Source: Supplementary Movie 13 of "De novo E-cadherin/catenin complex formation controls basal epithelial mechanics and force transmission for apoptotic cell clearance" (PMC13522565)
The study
The authors film living zebrafish embryos at blastula to gastrula stages and test what the adhesion protein E-cadherin does when the outer surface epithelium meets dying cells.

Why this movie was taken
Lipid aggregates containing phosphatidylserine, a synthetic stand-in for apoptotic cells, were transplanted into embryos at sphere stage (4 hpf). Cyan is Lifeact-GFP (F-actin); red is the Texas Red-labelled aggregates (if this is instead Movie 6, red is Lyn-tdTomato in Bax-expressing apoptotic cells). Left column: control embryo. Right column: embryo injected with E-cadherin morpholino, which lowers E-cadherin. Top row: epithelium. Bottom row: interior of the same embryo. Confocal imaging; the clock reads 02:56:15 in the last frame, probably h:min:s. Scale bar length is not stated for the movie.

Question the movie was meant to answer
Where are the red targets in the epithelium and interior over time, and does this differ between control and E-cadherin morpholino embryos?

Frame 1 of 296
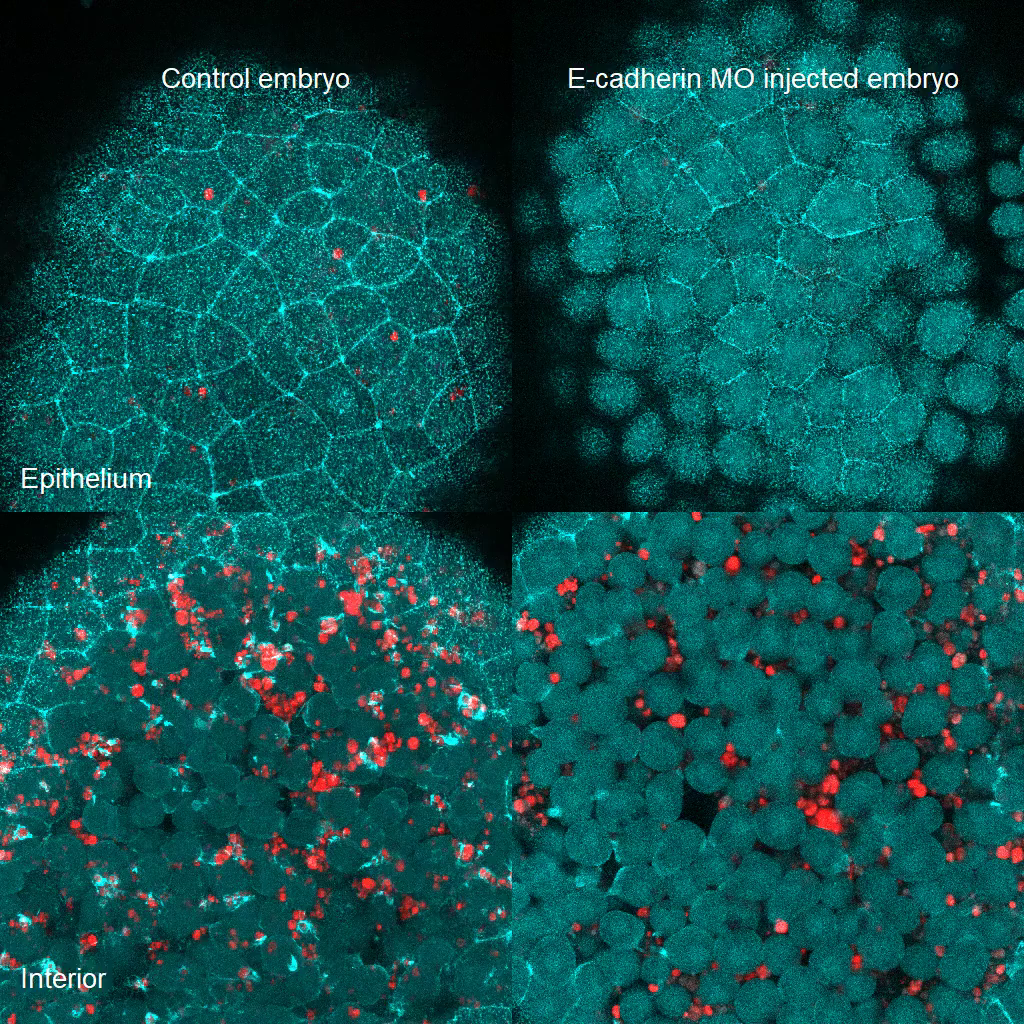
The blastula has two cell populations: the enveloping layer (EVL), a thin epithelium sealing the surface, and loosely packed deep cells beneath it. In earlier work on zebrafish embryos, EVL cells cleared apoptotic cells before professional phagocytes existed, recognising exposed phosphatidylserine and using actin-driven phagocytic cups to engulf them and protrusions to push them around. The red-channel targets, probably phosphatidylserine aggregates, supply that "eat me" signal, and the experiment asks whether clearance needs E-cadherin, which couples cells to one another and to cortical actin.

In the control, EVL cells form a continuous sheet, with Lifeact marking F-actin along their borders and concentrated at vertices. Only a few small targets lie in this plane; most are clustered among the deep cells. Bright F-actin patches sit against many of these clusters, so cells may already be responding to them, although no engulfment can be judged from one frame.

In the morphant, EVL borders are fainter and patchier, and rounded cells show through or beside them, consistent with weakened adhesion, though the optical plane could contribute. Almost no targets lie at the surface. In the interior, they occupy gaps between round deep cells, with far less F-actin beside them. The embryos therefore differ from the start, including in how many targets the sections contain.

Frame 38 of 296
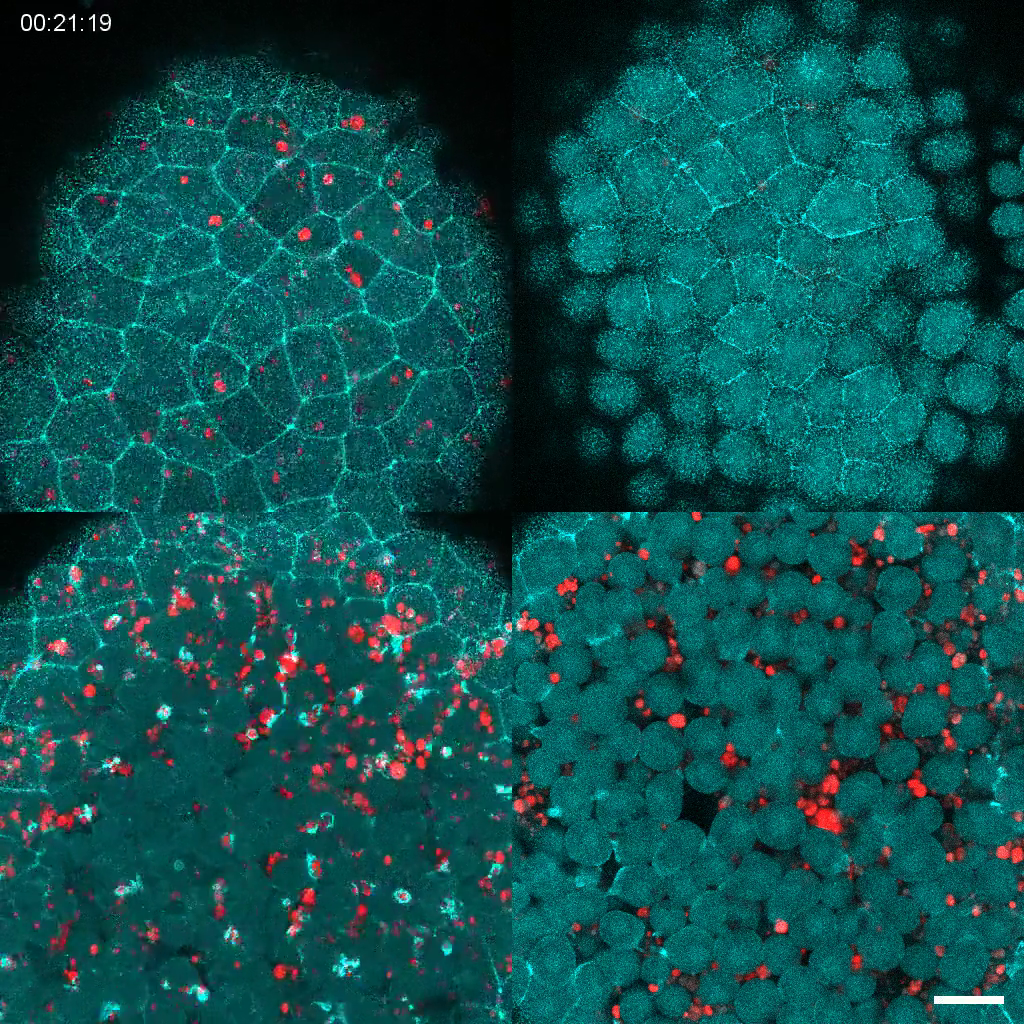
In the control, targets are reaching the EVL, and this epithelium is already answering one of them with F-actin. By 21 minutes the target area within EVL outlines has grown about fourfold, while the sheet stays continuous. The largest of these targets emerges beside a junction toward the embryo's margin at about 4 minutes, swells into view and then gains F-actin, until its whole outline is coated at 17 minutes. One interval later it has left the plane, and only a small F-actin patch stays at the junction. A phagocytic cup that closes and carries its target inward would look like this, although a protrusion pushing the target down, or a small focal shift, could look similar.

Among the deep cells, the total target area falls only slightly, but the big central clumps have given way to smaller, scattered groups. Over minutes, F-actin patches appear and vanish beside targets, and some now form rings around them. Such rings fit phagocytic cups or newly closed phagosomes, while streak-like patches may be pushing protrusions.

The morphant looks essentially identical throughout, down to individual deep cells. Living blastula cells would shift in 21 minutes, so this is probably a held image and says nothing yet about failed clearance.

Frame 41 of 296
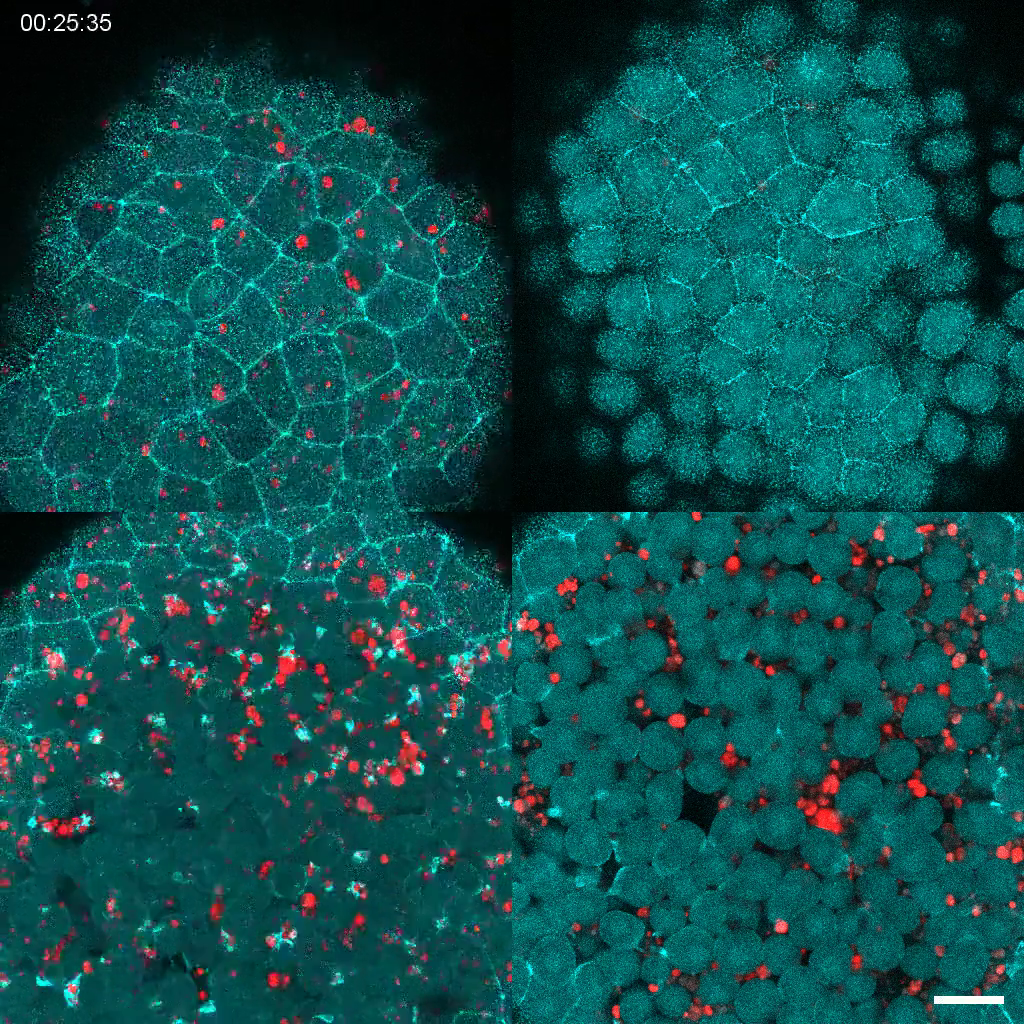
A control EVL cell divides while the sheet goes on taking up targets. Between 22:45 and 25:35 one large cell near the middle of the sheet shows two diffuse Lifeact-rich centres, then separates into two rounded daughters that meet at a cleft, with F-actin along each outline. The sheet stays sealed around them. Other EVL cells look rounder too, one with a target at its edge, so more may be about to divide. Target area in the EVL grows by about a fifth in these four minutes, so arrival continues.

Among the deep cells, F-actin is assembled and dismantled faster than the targets themselves move. Most patches change shape or vanish within one or two 85-second steps, and the conspicuous ring noted at 21 minutes is gone. The large central clump gains a partial F-actin coat and then loses most of it while staying in place. A phagosome sheds its actin after closing, but an abortive cup would look the same, and so would a cup leaving the focal plane. Beside another cluster, patches come to flank both ends without displacing it, so they could be gripping or pushing.

The morphant image is still unchanged, so no comparison of rates is possible.

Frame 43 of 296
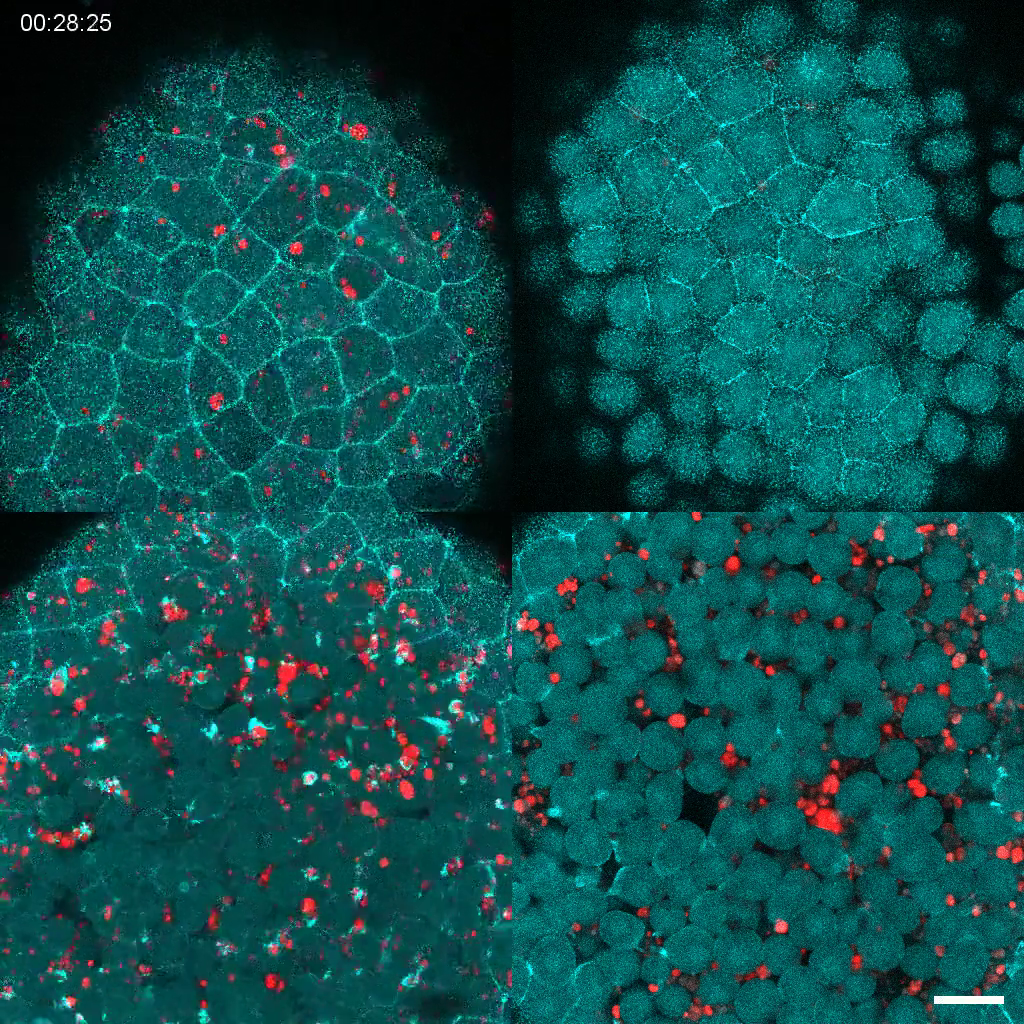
Control EVL cells respond to some targets with F-actin that comes and goes within one or two intervals. Near a junction toward the embryo's margin, a target that is nearly bare at 25:35 carries Lifeact signal at 27:00 and only part of it at 28:25. The same target was also coated at 22:45, so this is a repeated response rather than one lasting coat. It could be a cup that forms and fails, a grip from below, or F-actin rebuilt around a phagosome that has already closed. Most other EVL targets stay bare in the same cells, so they are either already internalised or not engaged.

The two daughter cells stay side by side and rounded within the sheet. The small round cell beside a target dims with the whole image at 27:00, but at 28:25 it is still there, less round, with the target inside its outline, so it has not divided.

Deeper, F-actin turnover continues: patches fade near some targets while elongated ones form elsewhere, as expected of short-lived protrusions. The largest central clump keeps a small, changing patch on one side and stays in place, so an F-actin response alone does not ensure engulfment.

The morphant image remains unchanged.

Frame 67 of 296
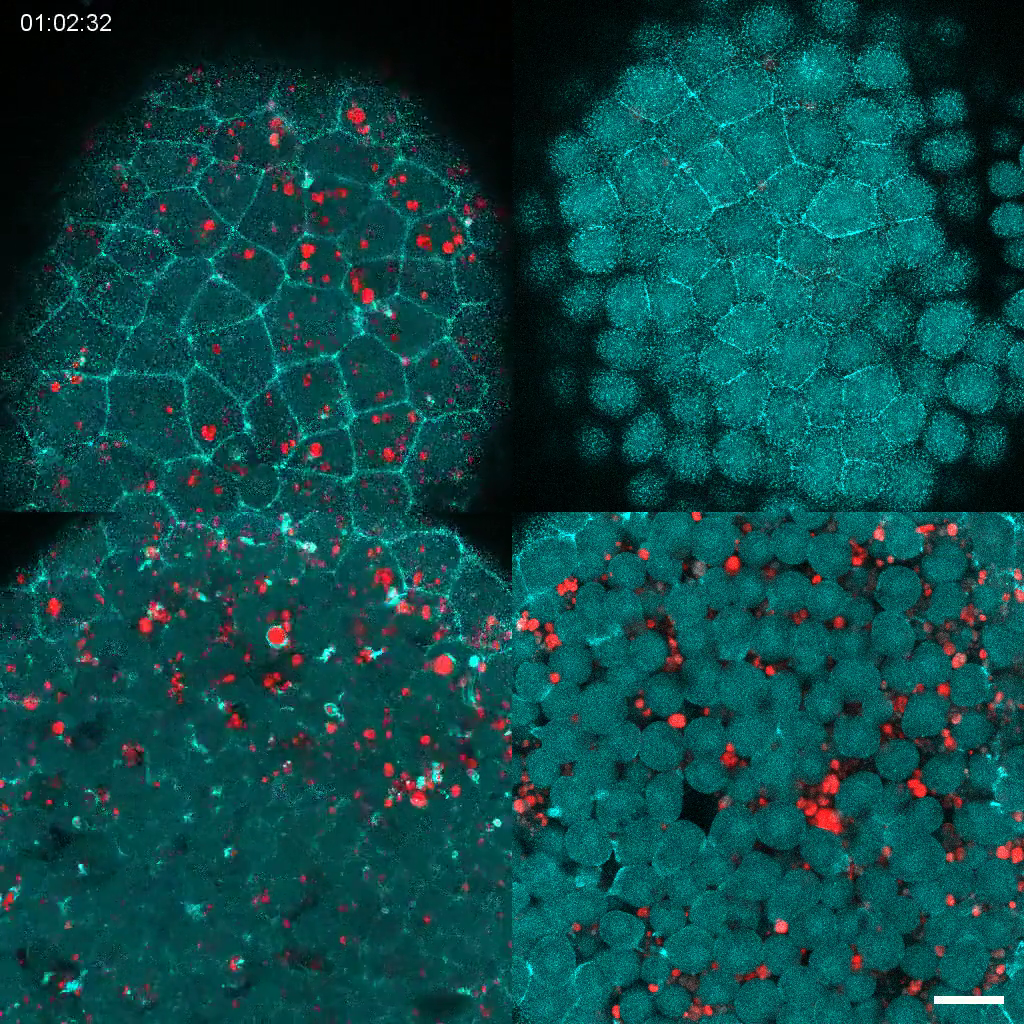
The control embryo is emptying its deep-cell layer of targets while the EVL gains some, consistent with continuing epithelial uptake. Over 34 minutes the deep target area falls by about a third and the EVL's grows by about 70%. Deep targets thin out most completely in the half of the interior farther from the visible EVL rim, and F-actin patches shrink there too. Actin assembly thus probably depends on targets being present. Deep-cell movement at the onset of epiboly, or focal drift, could also carry targets out of this section.

The large central clump goes on gaining and losing F-actin patches, more strongly from 34 minutes, and a compact round target near its last position now wears a nearly complete F-actin ring. This is probably a phagocytic cup or newly closed phagosome, though the engulfing cell is unclear.

The EVL remains continuous as more targets appear within its outlines. One, near a junction toward the margin, is coated and bare by turns, with bright coats at 39:48, 44:04 and 48:20. These flashes could be repeated attempts to grip it or F-actin rebuilt around a closed phagosome. The morphant image is unchanged, so no comparison is possible.

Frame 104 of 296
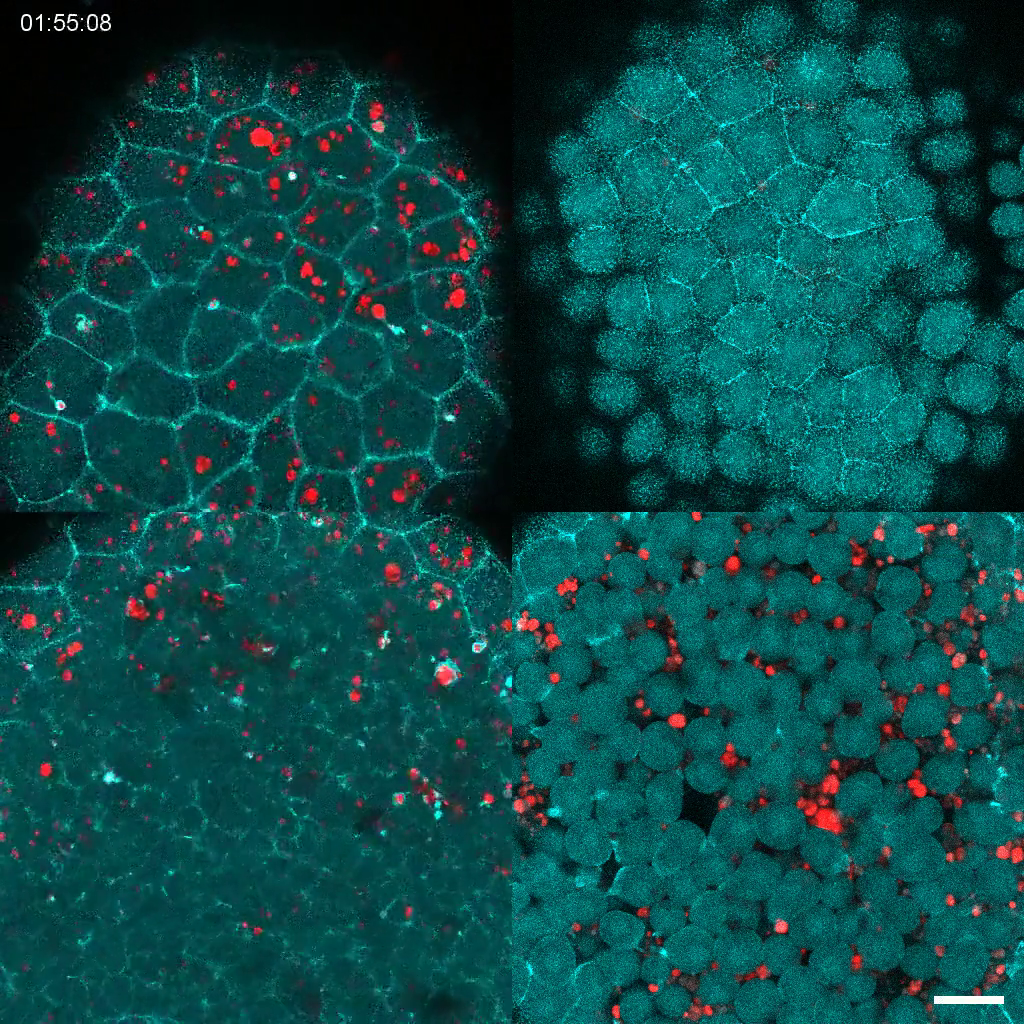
The control EVL has filled with targets, holds them through cell division, and has levelled off, while the deep layer in this section is nearly cleared. EVL target area rises until about 01:27 and then stays level, and deep target area falls by over 40% in these 53 minutes, with survivors mostly near the EVL rim. Deep F-actin patches dwindle too, leaving fine cortical lines between cells. Epiboly movements or focal drift could still contribute.

Several EVL cells divide. The clearest, loaded with many small targets, rounds up, splits between 01:30 and 01:32, and leaves targets in both daughters. Sharing them out this way is good evidence that they are inside the cell, although targets firmly attached beneath it might also be carried along.

Near the animal-side rim, a large target mass appears within one cell's outline at about 01:05. F-actin caps one side by 01:08, forms a complete ring at 01:24 that is gone three minutes later, and returns in part at 01:31, so the cell rebuilds actin around the mass repeatedly. A deep target near the rim stays mostly bare, then wears a broad coat by 01:55. An elongated F-actin structure persists beside another EVL target group, probably a sustained or repeatedly rebuilt protrusion.

The sheet stays continuous despite this load. The morphant image remains unchanged.

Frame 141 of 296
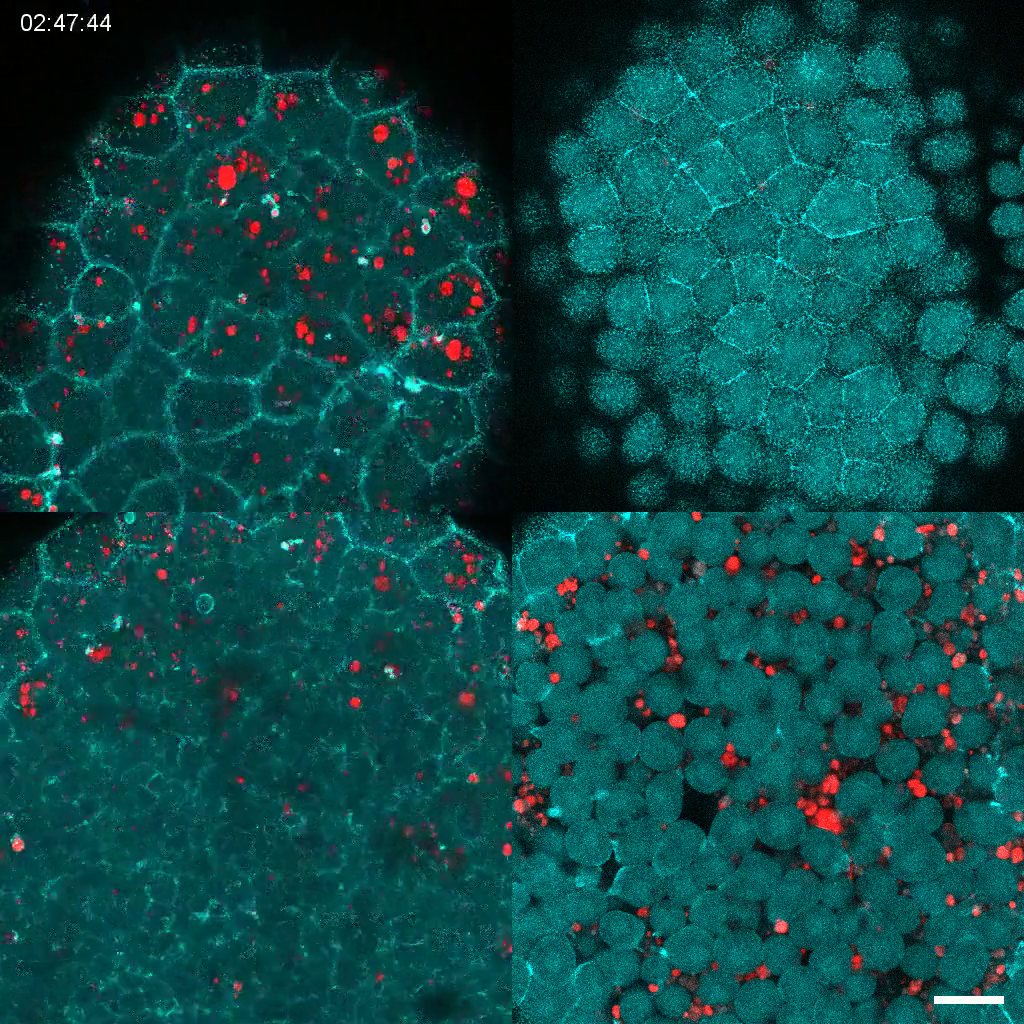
A target-loaded control EVL cell contracts until its outline collapses to a point. The elongated F-actin structure beside its targets thickens from about 02:06. At 02:18 F-actin outlines the whole cell, brightest on that side; by 02:22 the ring encloses roughly half the area, and at 02:24 it has closed to a single bright spot. Neighbouring borders now converge there as a rosette, and the cell's targets lie at or beside it. Ring closure with neighbours drawn in is what extrusion or inward loss of an epithelial cell would look like; strong apical constriction is the alternative, since the cell's fate below the plane is not seen. F-actin remains at the centre to 02:47.

On the opposite side of the sheet, cells round up and form daughters by about 02:12. A bright F-actin accumulation then builds at the vertex between them, around small targets lodged there, and persists.

Elsewhere the EVL retains its targets. The largest mass and its smaller neighbours shift together with the sheet, as expected if they are internalised, and F-actin is repeatedly rebuilt beside this mass.

Few targets remain in the deep-cell section, and clearance there has slowed. Many central EVL borders fade, probably because the section now cuts below them. The morphant image is unchanged.

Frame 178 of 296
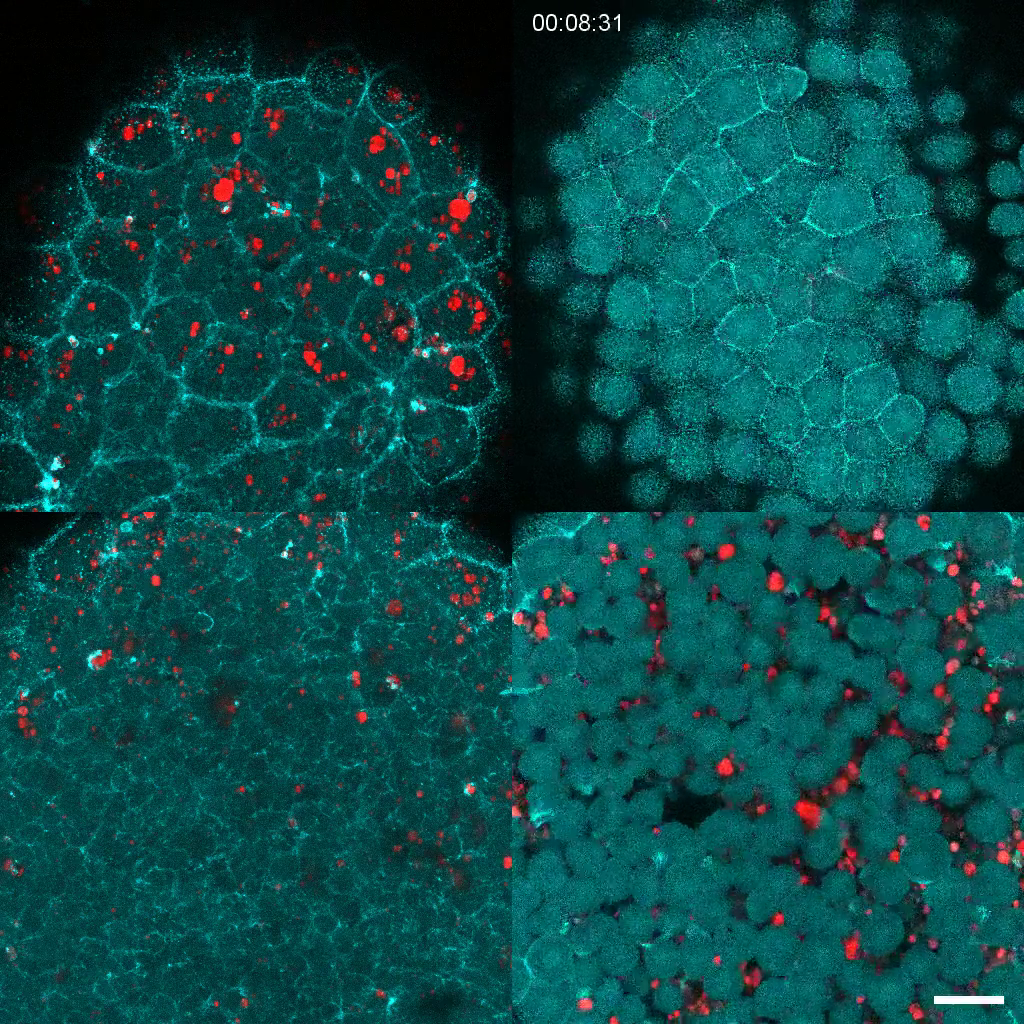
The morphant's recording now begins, and in its first 8.5 minutes the deep cells rearrange while most targets stay in the spaces between them. The deep-cell outlines shift and look less round, from motility, division or a changed plane. The largest central clump looks smaller, but many targets remain, with little F-actin beside them. EVL borders bend and reorganise, some more sharply outlined than before, so the sheet is at least partly connected despite E-cadherin depletion. Almost no targets have reached it, but this is too early to call uptake impaired, since the control built up its load over tens of minutes.

The control ends near 03:00 and is then held. Its EVL keeps its targets, and F-actin beside the largest mass, at the site where the loaded cell closed and at the junction on the opposite side persists to the end. One remaining deep target gains an F-actin coat, so late responses still occur. Central EVL borders are visible again, so their earlier fading was probably a focal effect rather than loss of junctions.

